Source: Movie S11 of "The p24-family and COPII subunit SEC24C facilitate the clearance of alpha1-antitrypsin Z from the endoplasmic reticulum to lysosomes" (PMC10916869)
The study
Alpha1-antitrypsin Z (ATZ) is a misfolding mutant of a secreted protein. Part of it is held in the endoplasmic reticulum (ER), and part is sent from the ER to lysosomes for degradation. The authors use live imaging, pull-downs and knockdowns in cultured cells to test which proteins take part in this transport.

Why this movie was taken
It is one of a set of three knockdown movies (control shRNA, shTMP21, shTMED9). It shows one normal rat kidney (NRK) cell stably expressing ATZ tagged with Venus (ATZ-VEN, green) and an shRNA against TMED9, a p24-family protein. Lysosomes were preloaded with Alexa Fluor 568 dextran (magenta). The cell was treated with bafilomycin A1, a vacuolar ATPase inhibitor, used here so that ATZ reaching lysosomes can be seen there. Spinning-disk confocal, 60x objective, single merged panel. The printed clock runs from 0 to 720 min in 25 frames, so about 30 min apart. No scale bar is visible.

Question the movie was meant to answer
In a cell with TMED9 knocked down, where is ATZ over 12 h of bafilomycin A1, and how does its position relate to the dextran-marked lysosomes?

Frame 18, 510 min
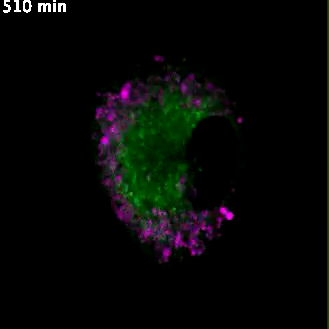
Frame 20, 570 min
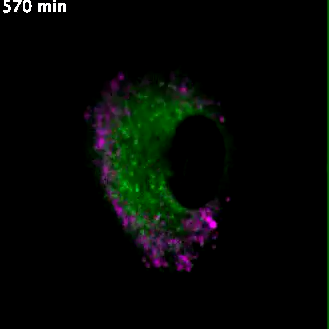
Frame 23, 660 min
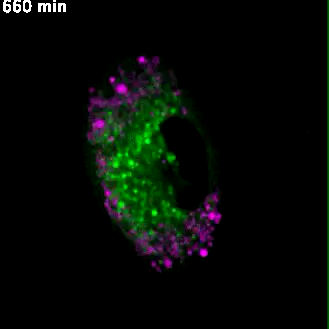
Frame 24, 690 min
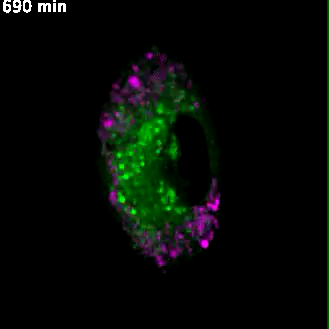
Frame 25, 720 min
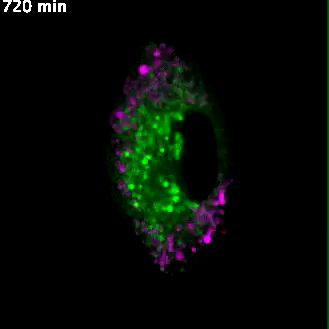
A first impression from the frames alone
ATZ gathers late into bright round bodies that lack dextran. Seen: the pool is mainly a haze until about 510 min. From 540-600 min it gains discrete bright ATZ-VEN bodies, most without dextran signal, and they are brightest at 660-720 min. Known: Z antitrypsin can form ER inclusions, and bafilomycin can hinder autophagosome-lysosome fusion. Inference: the bodies may be ER inclusions, ER exit or phagy sites stalled without TMED9, or unfused autophagosomes. The background predicts retention in the ER but not this second, body-forming state.

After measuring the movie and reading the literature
Blocked misfolded protein gathers into late, dye-poor bodies
In the one filmed cell depleted of the transport protein TMED9, a misfolded protein that mostly fails to reach lysosomes starts as a haze and, after about nine hours, partly gathers into bright bodies with little or no lysosome dye.

First the limits: one shTMED9 cell, no ER, LC3, LAMP1 or exit-site marker, and no recurrence in the other two knockdown-set movies (0 of 2). Cause and compartment are untested.

When the route from the ER to lysosomes is blocked, what form does the held protein take? The paper reports that less ATZ overlaps lysosomal dextran after TMED9 knockdown. In this cell the held ATZ changes form. Up to 390 min it is a fine haze with 1-2 bodies by my criterion. Bodies increase from 420 min and clearly from 540-600 min, to 23-27 at 660-720 min, holding 10-14% of the cell's ATZ signal against about 1% early. The cell median is flat over the last three hours, so this is not simple brightening. At 570-720 min 80-89% of bright peaks are dextran-free by ratio, strong dextran is no commoner than in random cytoplasm, and no channel shift restores overlap. Against this, weak red at the peaks (12-18) exceeds the cytoplasm median (3-6), so I call the bodies dextran-poor.

In the control cell the same code finds 90-98% of bright ATZ bodies carrying dextran. The shTMP21 cell stays hazy, with dextran-free bodies at or below 1.7% of signal. But two looser measures, p99/median and texture, do not set S11 apart from the control, and p99/median does not set it apart from shTMP21. The contrast rests on body count and share.

The printed figures cut both ways. The fixed shTMED9 cell of Fig. 4F is a smooth haze; that of Fig. 4H has green dots separate from dextran. The shSEC24C cell of Fig. 2D is full of dextran-free ATZ bodies. The text read gives overlap only.

The best explanation is ordinary: undelivered ATZ condenses in ER-derived structures. Z antitrypsin inclusions form by expression alone, and SEC24C loss makes Akita proinsulin collect in large ER puncta, though not procollagen. That is inference. Unfused carriers remain possible, since ATZ-loaded ER docks unfused without STX17, though here most bodies lie inside the lysosome rim. Dextran-poor endolysosomes are not excluded.

So this is a real late state in one cell, partly visible in the source figures and near known behaviour. What is left as new is a time course. Deciding tests: many shTMED9, shTMP21, shSEC24C and control cells matched for ATZ level; LAMP1, LC3, SEC24C and KDEL markers; bleaching of single bodies; and a run without bafilomycin.

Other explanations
1. Unfused autophagosomes or ER-derived vesicles, with bafilomycin adding to the block (about 20%). For: late build-up under bafilomycin; without STX17, ATZ-loaded ER subdomains dock at endolysosomes unfused. Against: the control has bafilomycin too and ATZ reaches dextran compartments; bodies lie mostly inside the dextran rim, not along it.
2. Endolysosomes with little dextran (about 15%). For: dextran marks only loaded compartments; red at the bodies is 12-18 against 3-6 in cytoplasm. Against: 90-98% of bright control bodies have clear dextran, but one cell whose ATZ area is crowded with dextran. Not excluded without LAMP1.
3. ERGIC-type rerouting as with 3-MA (about 5%). For: 3-MA raises ATZ-ERGIC53 overlap from 21 to 60%. Against: S8 is a coarse perinuclear mass by 120 min.
4. Display, focus, compression or misregistration as the whole cause (about 5%). Against: body share rises while the median is flat; shift test negative; the same code finds dextran-positive bodies in S9.
Separate doubt across all: expression level or long-imaging stress of this cell rather than TMED9 loss.

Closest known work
Nearest: PMC10916869 (source, opened): same block; fixed cells in Fig. 2D (shSEC24C) and 4H (shTMED9) already show dextran-free ATZ dots. Left as new: only the time course in one shTMED9 cell.
PMC8486381 (opened, passages): SEC24C or RTN3 depletion makes Akita proinsulin accumulate as large ER puncta; different cargo and block; procollagen did not behave so.
PMC8993113, PMC5102109 (opened, passages): fluorescent Z antitrypsin forms ER inclusions in CHO cells by expression alone; no TMED9 loss, no lysosome dye.
PMC12578312 (opened, passages): ATZ in ER subdomains docked at, not fused with, LAMP1 endolysosomes without STX17; those touch lysosomes.
PMC12052135 (opened, passages): TMED9 in clearance of GPI-anchored proteins; cites ATZ only.
PMC11414720, PMC11645142 (abstract openings only): TMED9 presence entraps, or TMEDs traffic, other misfolded cargo.

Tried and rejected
Counting all local maxima gave a weak trend, because compression texture in dim frames yields false dextran-free peaks; replaced by bodies bright against local background and cell median. The 2x-median rule penalises neither a central haze evenly nor S9, whose dextran-poor area is small. Texture stays 0.18-0.22 in S10 and rises 0.22 to 0.39 in S11, but is 0.23-0.34 in S9, so it does not separate S11 from control. p99/median separates neither. S9's neighbour has 983-1532 saturated green pixels in the crop and was discarded. Tracking single bodies was not attempted: 30 min steps are too long.

